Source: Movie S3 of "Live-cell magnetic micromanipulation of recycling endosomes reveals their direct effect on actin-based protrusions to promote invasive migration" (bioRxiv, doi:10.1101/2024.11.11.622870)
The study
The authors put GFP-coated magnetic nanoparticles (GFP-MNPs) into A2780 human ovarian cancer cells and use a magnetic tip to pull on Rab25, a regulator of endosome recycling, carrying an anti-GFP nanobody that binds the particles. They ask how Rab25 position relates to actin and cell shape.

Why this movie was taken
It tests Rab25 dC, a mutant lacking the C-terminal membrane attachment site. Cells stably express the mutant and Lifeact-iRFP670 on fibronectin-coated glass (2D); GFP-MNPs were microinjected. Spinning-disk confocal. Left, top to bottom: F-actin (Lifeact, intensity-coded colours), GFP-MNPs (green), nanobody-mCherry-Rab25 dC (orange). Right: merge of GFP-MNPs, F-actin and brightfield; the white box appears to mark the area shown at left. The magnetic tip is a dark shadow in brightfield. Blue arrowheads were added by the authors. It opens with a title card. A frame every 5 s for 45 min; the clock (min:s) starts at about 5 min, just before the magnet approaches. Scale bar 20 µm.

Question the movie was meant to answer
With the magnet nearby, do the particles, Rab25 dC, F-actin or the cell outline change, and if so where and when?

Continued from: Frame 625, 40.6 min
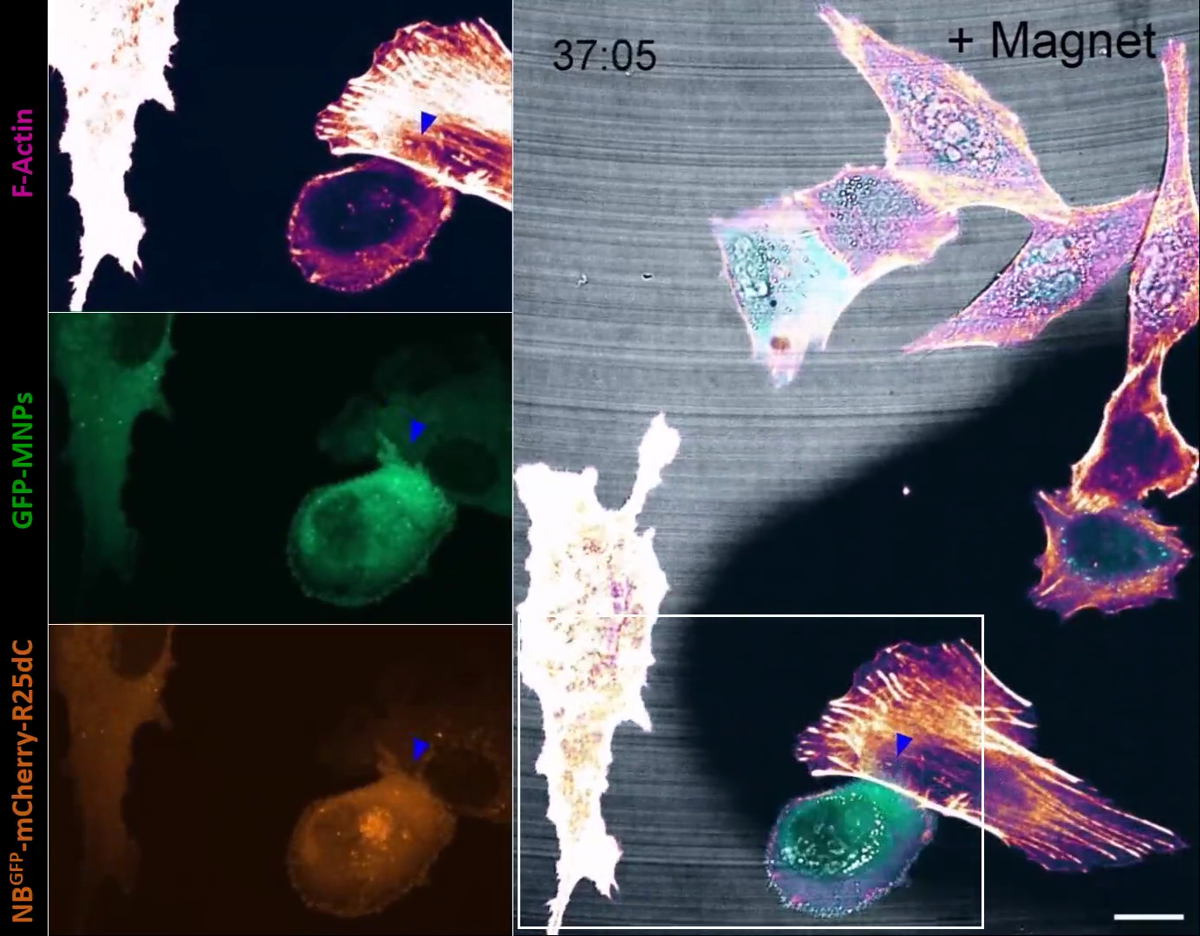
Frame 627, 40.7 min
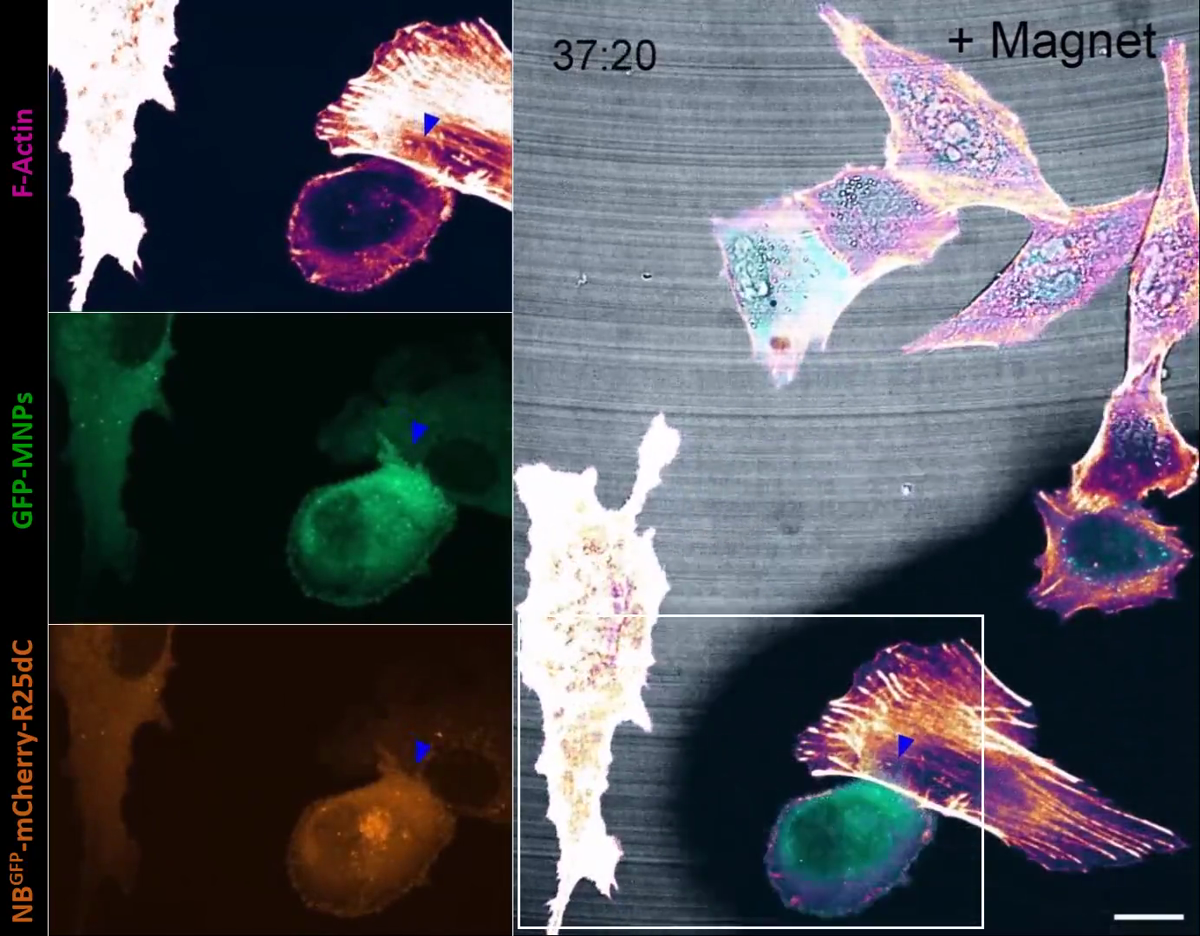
The injected cell does not visibly respond over these 15 s, although its load shifts again. GFP-MNPs still fill the spiky process beside the spread neighbour and stay enriched at that side of the cell. Rab25 dC enters the process only faintly and keeps its bright juxtanuclear patch. The thin, patchy F-actin band and the outline hold.

The tip moves roughly 30 µm away from the upper group, and its shadow now fully covers the injected cell. The loss of bright granules there is therefore optical and not a change in organelles.

With the tip closer to overhead, the pull is probably stronger but more vertical, so it may favour the existing process less. Particles packed at a margin would take minutes to redistribute, so their persistence here does not yet show whether sustained pull maintains the process.

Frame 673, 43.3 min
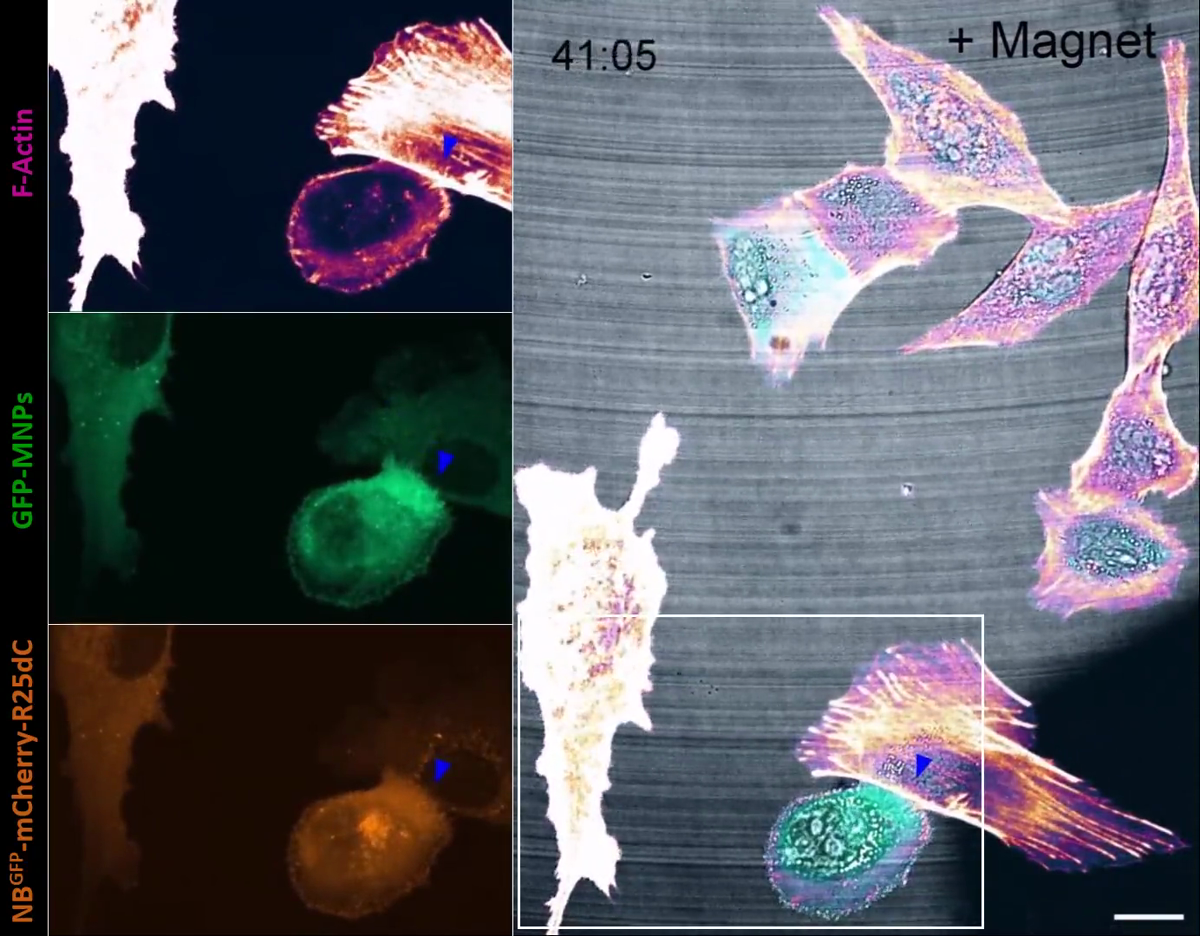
The injected cell takes back most of its particle-filled process while keeping its GFP-MNPs gathered at the corner beside the spread neighbour. The tip withdraws about 80 µm, mostly by 38:25, uncovering the cell but staying beside it on the neighbour's side. The process begins to shorten as the tip moves off, loses about 5-7 µm, mostly between 38:25 and 39:30, and is a blunt, fringed margin by 40:00, with only a slight regrowth by 41:05. The cap looks brighter over these minutes, but the rest of the cell and a neighbouring cell brighten nearly as much, so focus explains most of this and tighter packing is not shown.

The process was therefore not a stable protrusion. Its loss as the tip moved could mean that it depended on load, but similar spikes regressed earlier under a stationary tip, so ordinary filopodial or ruffle turnover is equally plausible.

Rab25 dC fades from the process, is only modestly enriched at the cap, and keeps its juxtanuclear patch. F-actin stays a patchy peripheral band with no visible actin-rich front at the cap.

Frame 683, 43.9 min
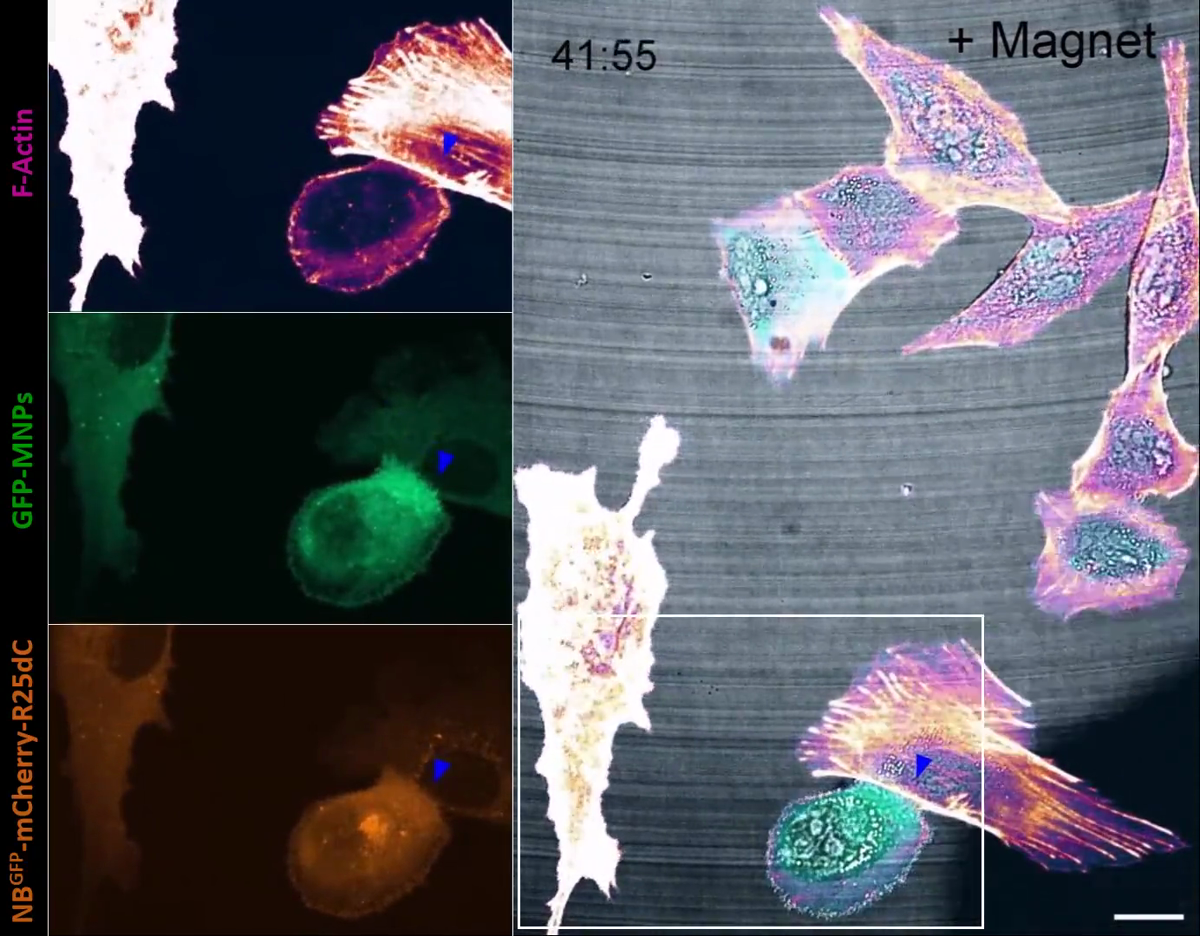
The injected cell holds its GFP-MNP cap through a brief excursion of the magnet, showing that packed cargo does not relax or re-aim within tens of seconds. By 41:15 the tip swings several tens of micrometres toward the two particle-poor cells beyond the spread neighbour; it stays there through 41:40 and is nearly back by 41:55. The pull probably changed angle, but the cap stays at the same corner, and crowding would make a 50 s test short anyway.

The facing margin keeps its short, particle-filled fringe, which fills out slightly but gains at most about 1 µm. Rab25 dC remains modestly enriched there, with its juxtanuclear patch in place. F-actin on the side away from the cap dims in one step at about 41:35. Because the neighbour's actin dims and the left-hand cell's saturated actin opens up in the same step, a small focus shift explains this more readily than disassembly.

The cell briefly under the tip keeps its outline and peripheral puncta, with no visible cortical response.

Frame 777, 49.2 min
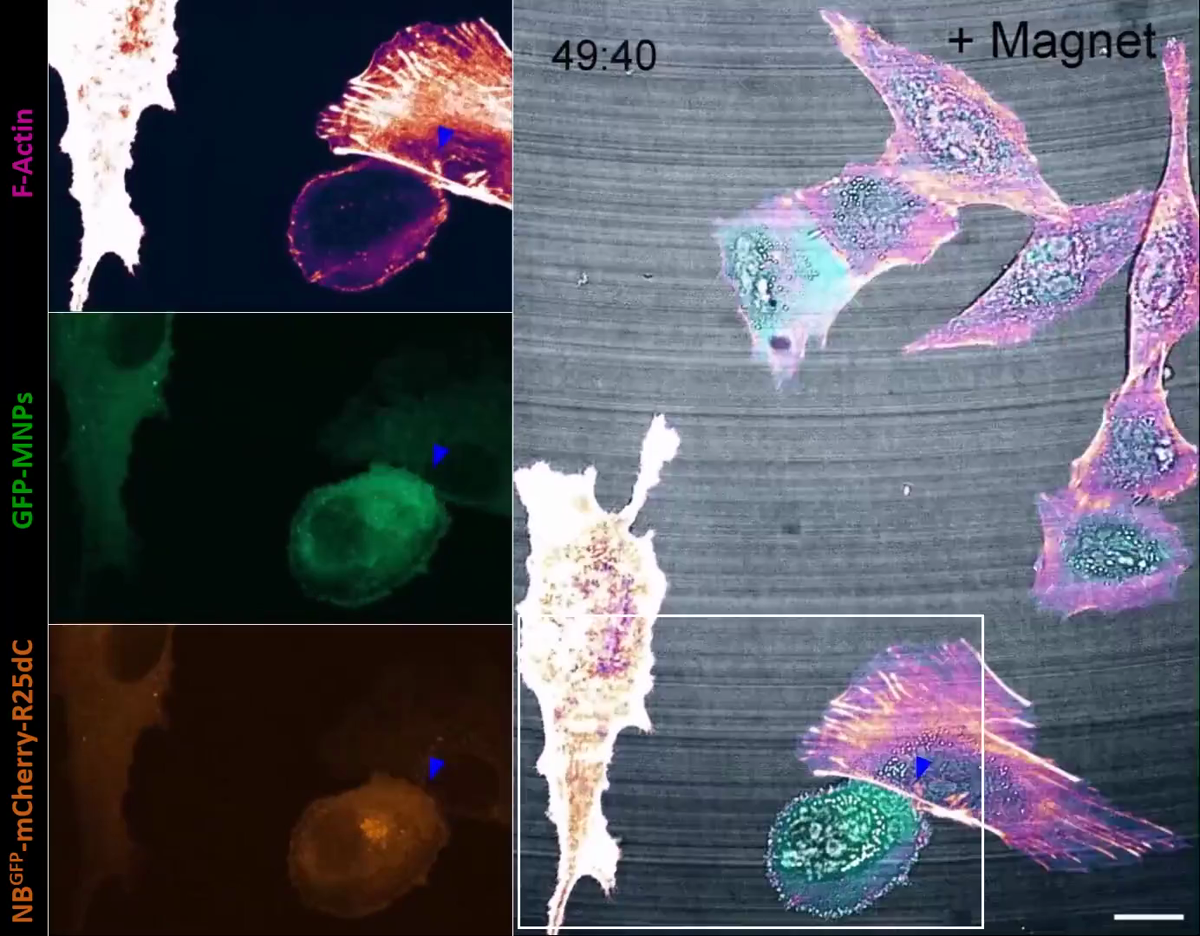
The injected cell keeps its GFP-MNPs gathered at the same corner under a steady pull for most of this interval, and the distribution stays nearly constant, with no new outgrowth. From 41:55 to 49:35 the cap and its short fringe persist, and Rab25 dC remains only modestly enriched there. The F-actin band away from the cap partly recovers, supporting focus rather than disassembly as the cause of its earlier dimming.

At 49:40 the tip's shadow has left the field, so the load has probably dropped sharply. The cap is dimmer and less distinct and its fringed margin smoother, but this happens in the same single step in which particles, Rab25 dC and actin dim in several cells. A refocus explains that, and particles that took minutes to gather would not disperse in 5 s. The juxtanuclear Rab25 dC patch, now resolved into puncta, stays in place, consistent with aggregates or an endosome-associated pool.

Overall, the particles were gathered and Rab25 dC partly followed; the facing side advanced a few micrometres to meet the neighbour and a process came and went, without a visible broad actin-rich front. Attributing this to the missing membrane anchor still requires the full-length Rab25 comparison.

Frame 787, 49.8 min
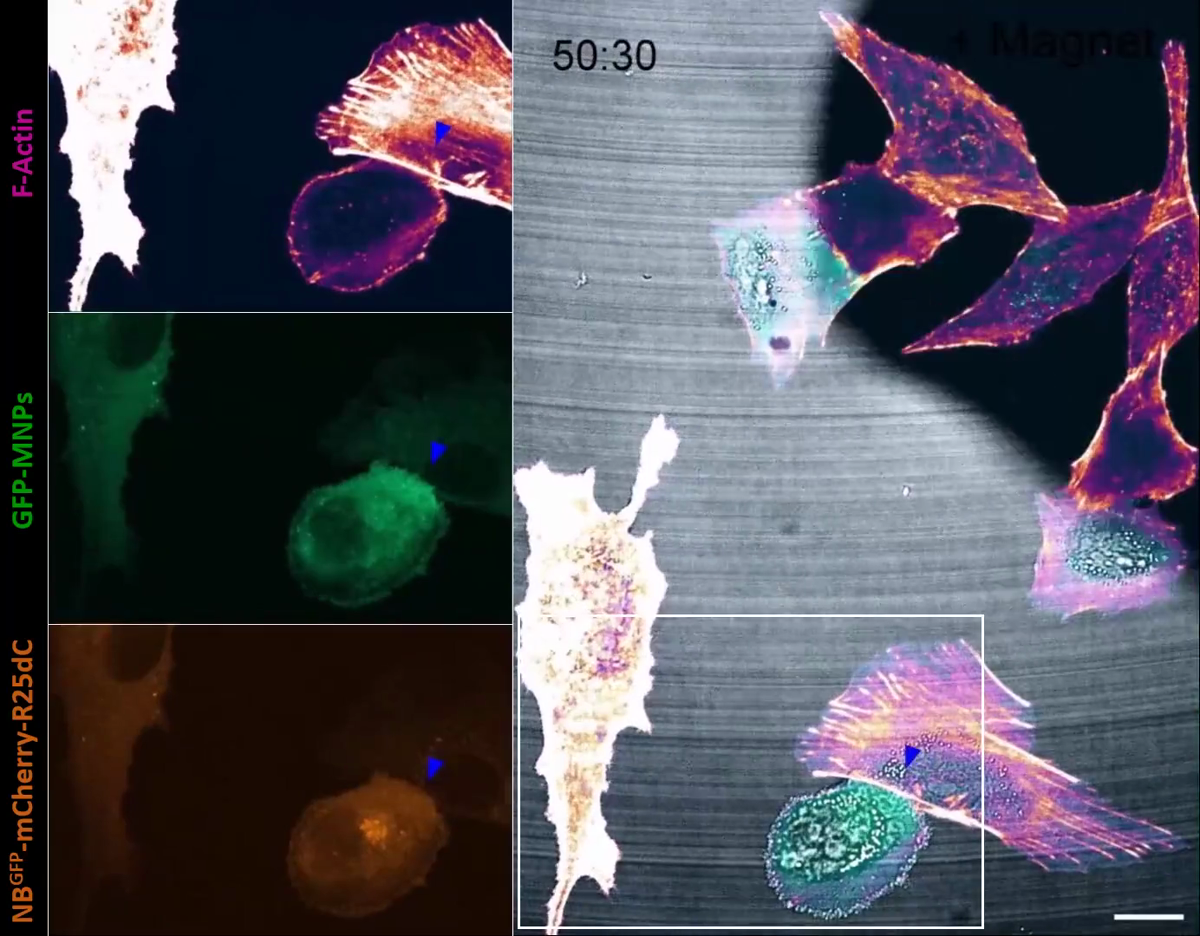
The injected cell does not clearly respond as the magnet returns. The tip re-enters by 49:55 from beyond the particle-poor cells and reaches the upper group by 50:30, so the pull is again on the cap's side, though its strength cannot be read from the shadow. GFP-MNPs remain biased toward the corner beside the spread neighbour; any brightening there is too small to separate from focus. Rab25 dC keeps its juxtanuclear puncta, the F-actin margin stays thin and patchy, and no spike or lamellipodium forms. Since gathering took minutes earlier, 50 s tests neither renewed packing nor outgrowth.

The tip's disappearance that I noted at 49:40 was thus a short repositioning, which makes it a poor test of whether the cap relaxes without load.

The cells newly beneath the tip keep their outlines, and the spindle-shaped cell's particle puncta stay near its centre. Their sharper actin is again the loss of brightfield light, with no sign of a rapid cortical reaction.

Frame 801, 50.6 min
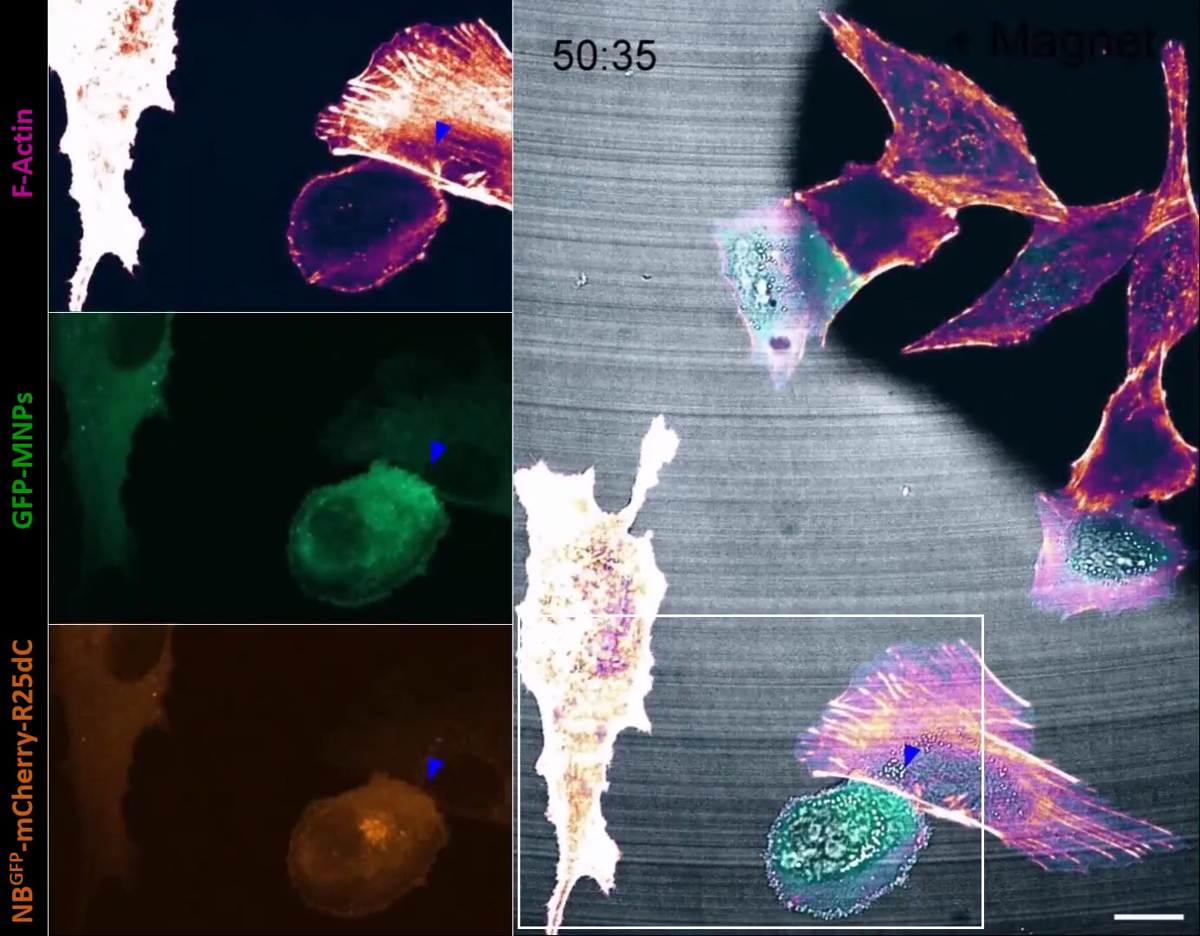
The injected cell shows no visible response in what is really only one 5 s step: the clock reaches 50:35 and then holds, so the unchanged images after that are not evidence of stability. The tip advances a further 5-10 µm across the upper group, too little and too late to test renewed particle drift.

The cell thus ends with its GFP-MNPs still biased toward the side beside the spread neighbour, Rab25 dC only modestly enriched there apart from its juxtanuclear puncta, and a thin, patchy F-actin margin. Its outline has changed on that side only: the original pointed corner has drawn back by about 3 µm, and the edge facing the neighbour bulges about 5 µm further out than at 05:00 and touches it, while the far margins have hardly moved. The neighbour's edge also came a few micrometres closer, so adhesion or pulling between the cells could have helped.

Gathering the particles with part of the mutant for some 40 min thus gave a slow, blunt local advance and a process that did not last. The lack of a broad actin-rich front fits a need for Rab25's own membrane attachment, but incomplete capture of the mutant, weak effector binding or the neighbour's contact could also explain it. The full-length comparison, and a sustained release from the magnet, remain untested here.

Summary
Rab25 normally regulates traffic on recycling endosomes. Here it lacks its membrane anchor and is coupled by a nanobody to magnetic particles, so moving the particles should concentrate the mutant without directly towing endosomes. All times are from the movie clock.

At 05:00 the injected oval cell held GFP-MNPs and Rab25 dC throughout its cytoplasm and ruffled margin, inside a peripheral F-actin band. The magnet arrived by 05:20. Particles began to build up behind a small facing corner by 06:40, about a fifth above baseline, filled it brightly by 08:45-10:05 and formed a dense cap by 15:30: an early, slow drift through crowded cytoplasm. Rab25 dC partly followed.

The corner swelled into a knob that extended about 3 µm by 12:05 and then broadened. The edge facing the neighbour advanced until the two cells touched by 23:50, and it frayed into spikes at 18:15-22:10. A finger-like process grew mainly after about 31:05, was longest near 37:05 and had retracted by 40:00, as the tip withdrew. F-actin cleared from the cap's interior and formed only short bundles at its margin. At 50:35 the particles were still biased, the original corner was gone and the facing side bulged about 5 µm further than at 05:00.

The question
The movie answers this partly. The particles clearly moved toward the magnet, detectably within about a minute of its arrival and strongly within several minutes (compare 05:00, 07:20 and 15:30), and Rab25 dC moved partly with them. The cell edge responded only on the cap's side: a slow, blunt advance of about 5 µm that remained at the end, while the far margins hardly moved, and a process that was lost. The neighbour's edge also approached by a few micrometres, so contact between the cells may have contributed. F-actin built no broad front at the cap: short bright bundles appeared at its margin (about 17:00-20:00), but the broadest band lay on the opposite side at 28:20, and the margin was thin and patchy at 37:20 and 50:35.

Focus shifts, saturated particle signal from about 10:00 to 33:50 and the neighbour's saturated Lifeact signal limit the reading. In the authors' Movie S1, which shows pulled GFP-MNPs without a Rab25 channel, particles also fill a spiky fringe at the cap, so the spikes need not involve Rab25. This is one cell, without the full-length comparison, so the weak actin response fits a need for membrane attachment but does not prove it.

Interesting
1. Rab25 dC was enriched beside the nucleus, where the particles had no matching peak. The bias was already present at 05:00; at 34:05, with less saturation, it resolved as a compact patch that stayed as the magnet moved. It could be aggregates or mutant bound by effectors at a recycling compartment. I am confident that the patch is there, but unsure of its identity. Rab11 or transferrin co-labelling, photobleaching and an effector-binding mutant would test this.

2. The particle-filled process shortened by 5-7 µm as the tip withdrew, mostly between 38:25 and 39:30. It may be a load-dependent bulge, but similar spikes regressed under a stationary tip, so my confidence is low. Repeated magnet on-off cycles, particles with nanobody-mCherry alone, and different membrane labels in the two cells would separate force, Rab25 and contact.

3. The F-actin band became thinner and patchier between 07:20 and 50:35. Cortical remodelling is possible, but bleaching and focus are strong alternatives, so confidence is low. Z-stacks with a membrane reference, and uninjected cells under the same magnet, would test it.

